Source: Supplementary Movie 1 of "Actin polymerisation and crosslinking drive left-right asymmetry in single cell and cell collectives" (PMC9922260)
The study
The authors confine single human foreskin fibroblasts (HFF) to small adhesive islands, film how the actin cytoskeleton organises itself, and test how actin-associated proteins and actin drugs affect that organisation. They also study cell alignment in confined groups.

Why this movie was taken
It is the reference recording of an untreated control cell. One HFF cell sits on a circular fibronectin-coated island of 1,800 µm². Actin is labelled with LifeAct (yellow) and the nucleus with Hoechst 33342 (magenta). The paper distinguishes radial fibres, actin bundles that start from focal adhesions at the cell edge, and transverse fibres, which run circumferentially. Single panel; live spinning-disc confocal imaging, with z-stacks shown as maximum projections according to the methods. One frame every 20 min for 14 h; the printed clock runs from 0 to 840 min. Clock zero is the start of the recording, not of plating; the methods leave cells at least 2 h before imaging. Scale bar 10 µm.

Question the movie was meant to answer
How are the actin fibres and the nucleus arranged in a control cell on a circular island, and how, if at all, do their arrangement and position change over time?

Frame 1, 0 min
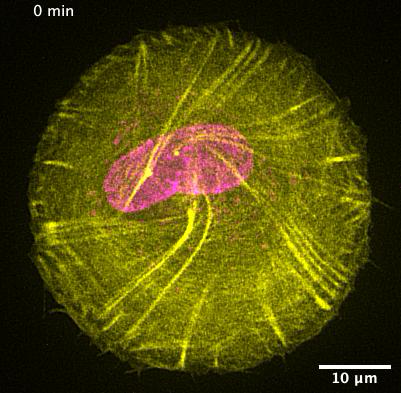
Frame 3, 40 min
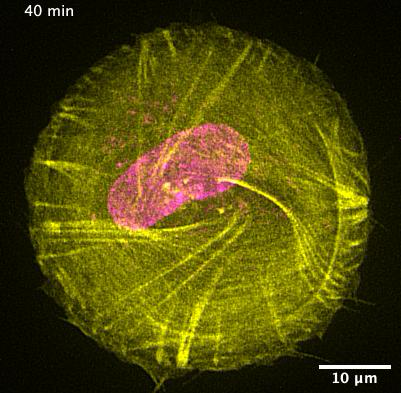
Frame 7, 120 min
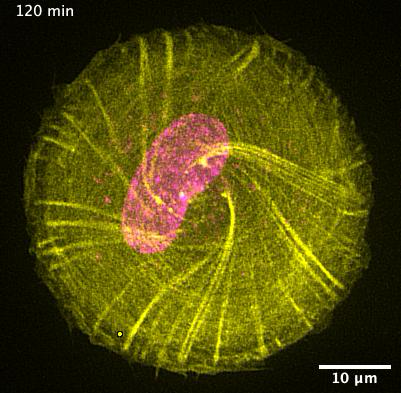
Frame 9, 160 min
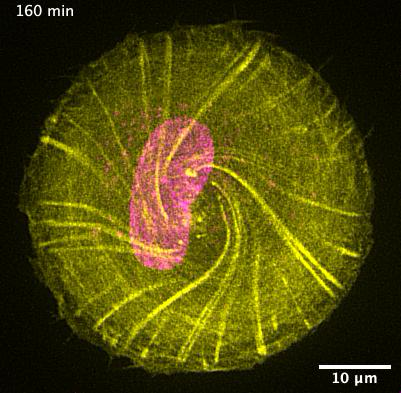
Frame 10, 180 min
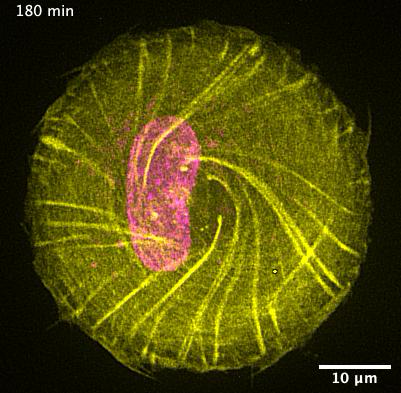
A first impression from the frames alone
Nuclear spin and orbit are matched, so the concave side keeps facing the centre. Seen: the indented side of the nucleus faces the island centre when it lies above (0 and 600 min), left (180 and 760 min), below (300 min) and right (440 min). Measurements in the notes give about 475° of spin and 460° of orbit. The background does not predict this. Inference: the nucleus is carried as part of a nearly rigid core, or something in the notch, such as the centrosome and associated organelles, holds its orientation. A rigidly rotating interior would produce the match without any tether, so the lock alone does not prove one.

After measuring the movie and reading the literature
Bean-shaped nucleus circles with hollow side inward
In one fibroblast on a round adhesive spot, the bean-shaped nucleus circles the middle of the cell while turning by nearly the same amount, so its hollow side keeps facing roughly the middle for 14 hours, as a body turning about a point just outside itself would do.

Nothing in these movies tests what holds the nucleus: no organelle is labelled and no tether is cut. The motion can be measured, fully in one cell and roughly in a second.

The nucleus of this control fibroblast is a bean about 23 by 10 µm lying 5.5 µm off the centre of its round island. Over 14 hours it goes anticlockwise round the centre by 459° and turns on itself by 476°. Tracking chromatin texture, without the outline, gives 475°. The concave side points to the centre within 30° in 43 of 43 frames. The first reader's figures are right, and drift or segmentation cannot account for them.

The lock is loose. Spin gained 44° on orbit in the first 320 minutes, orbit recovered 29°, and the two then matched. Step by step they correlate at 0.60, above every circular shift, so they share more than a trend.

The simplest account is a nucleus carried round a pole about 1 µm outside its concave edge, which makes spin and orbit largely one motion. One such pole describes 96% of the centroid's movement, but a turn at constant rate does almost as well, 91-94%, so that fit is weak support. A rigid core is less secure still: visible actin did not show the nucleus's rotation in a search that recovered it from Hoechst, though anchored fibres make that test weak.

Rigid turning also does not say why the hollow side faced inward to begin with. In Movie 7 a second nucleus, seen as a shadow and marked by hand, moves round an ellipse with 150° each of orbit and spin, its inner side within 33° of the centre, curving for a time around a bright central actin/VASP body. Yet it first slid 53° along the wall while spinning only 9°, and its axis follows the wall as well as the centre (rms 20° against 23°). Confinement of a long nucleus may supply the alignment, leaving a two-way choice of side, which two cells cannot settle.

The authors mention nuclear rotation for Movie 7 and, in the review file, say that actin swirling more likely drives the nucleus. Earlier work on the same cells and islands showed nuclei rotating with the swirl, and enucleated cells still swirling. What is left as new, in the passages and figures read, is the spin-orbit comparison and the inward concave side in one circular cell: a measured case of a known passive rotation. A central structure that indents and orients the nucleus remains possible, about one in five.

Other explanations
1. Steric or tangential alignment: a 23 µm nucleus in a 48 µm disc lies along the circle, leaving only a two-way choice (concave in or out). For: in the Movie 7 ellipse the long axis fits the wall tangent as well as the centre tangent (rms 20° and 23°, 10 hand-marked times), and early on it slides along the wall. Against: residuals reach 35°, and it does not choose the inward side. Likely contributes, about 45%; compatible with the best explanation. 2. A central structure (centrosome/Golgi or actin convergence zone) indents the nucleus and sets the inward side. For: fitted pole at the notch; bright LifeAct puncta near it in body-frame averages (not tracked singly); in Movie 7 the nucleus bends around a bright central VASP/LifeAct body and later straightens. Against: 2 cells only, structure unidentified, no perturbation. About 30% as the cause of facing inward. 3. Active tether with restoring torque: the lag returns (slope -0.11 per frame), but one excursion cannot show restoration. About 10%. 4. Artefact (drift, segmentation, choice of centre): excluded by texture tracking, stable outline and nine trial centres; <2%.

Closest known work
Nearest opened: PMC6432717 (Jalal 2019; passages): same HFF cells on 1,800 µm² islands; nuclei rotate anticlockwise with the swirl, nuclear overlays at 90-min intervals (Fig. 7A, legend read only, so its overlay may already show orbit), enucleated cells still swirl. Left as new: the spin-orbit comparison and the inward concave side. PMC12387757 (Caco-2; passages): nucleus rotates clockwise about 50°/h with cytoplasm and dorsal membrane; no orbit or concavity in the passages read. PMC10942803 (C2C12; passages): static nucleus-centrosome axis and organelle bias. PMC9922260: source, read in passages.

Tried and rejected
Angular cross-correlation of actin in rings: outer rings correctly gave 0° (cc 0.6), inner rings broad peaks with inconsistent thirds, some negative; no rotation profile claimed. Disc rotation search: worked on Hoechst, not on actin. The 96% one-pole fit as proof of rigid turning: dropped, since a constant-rate ramp reaches 91-94%. First automatic segmentation of Movie 7 failed; the second is partly usable. Movies 3 and 5 as smoothed actin: no notch readable. Searches on nuclear rotation about a centrosome or a notch facing it gave no direct match; weak as evidence of absence. Movies 2 and 8 were not opened.

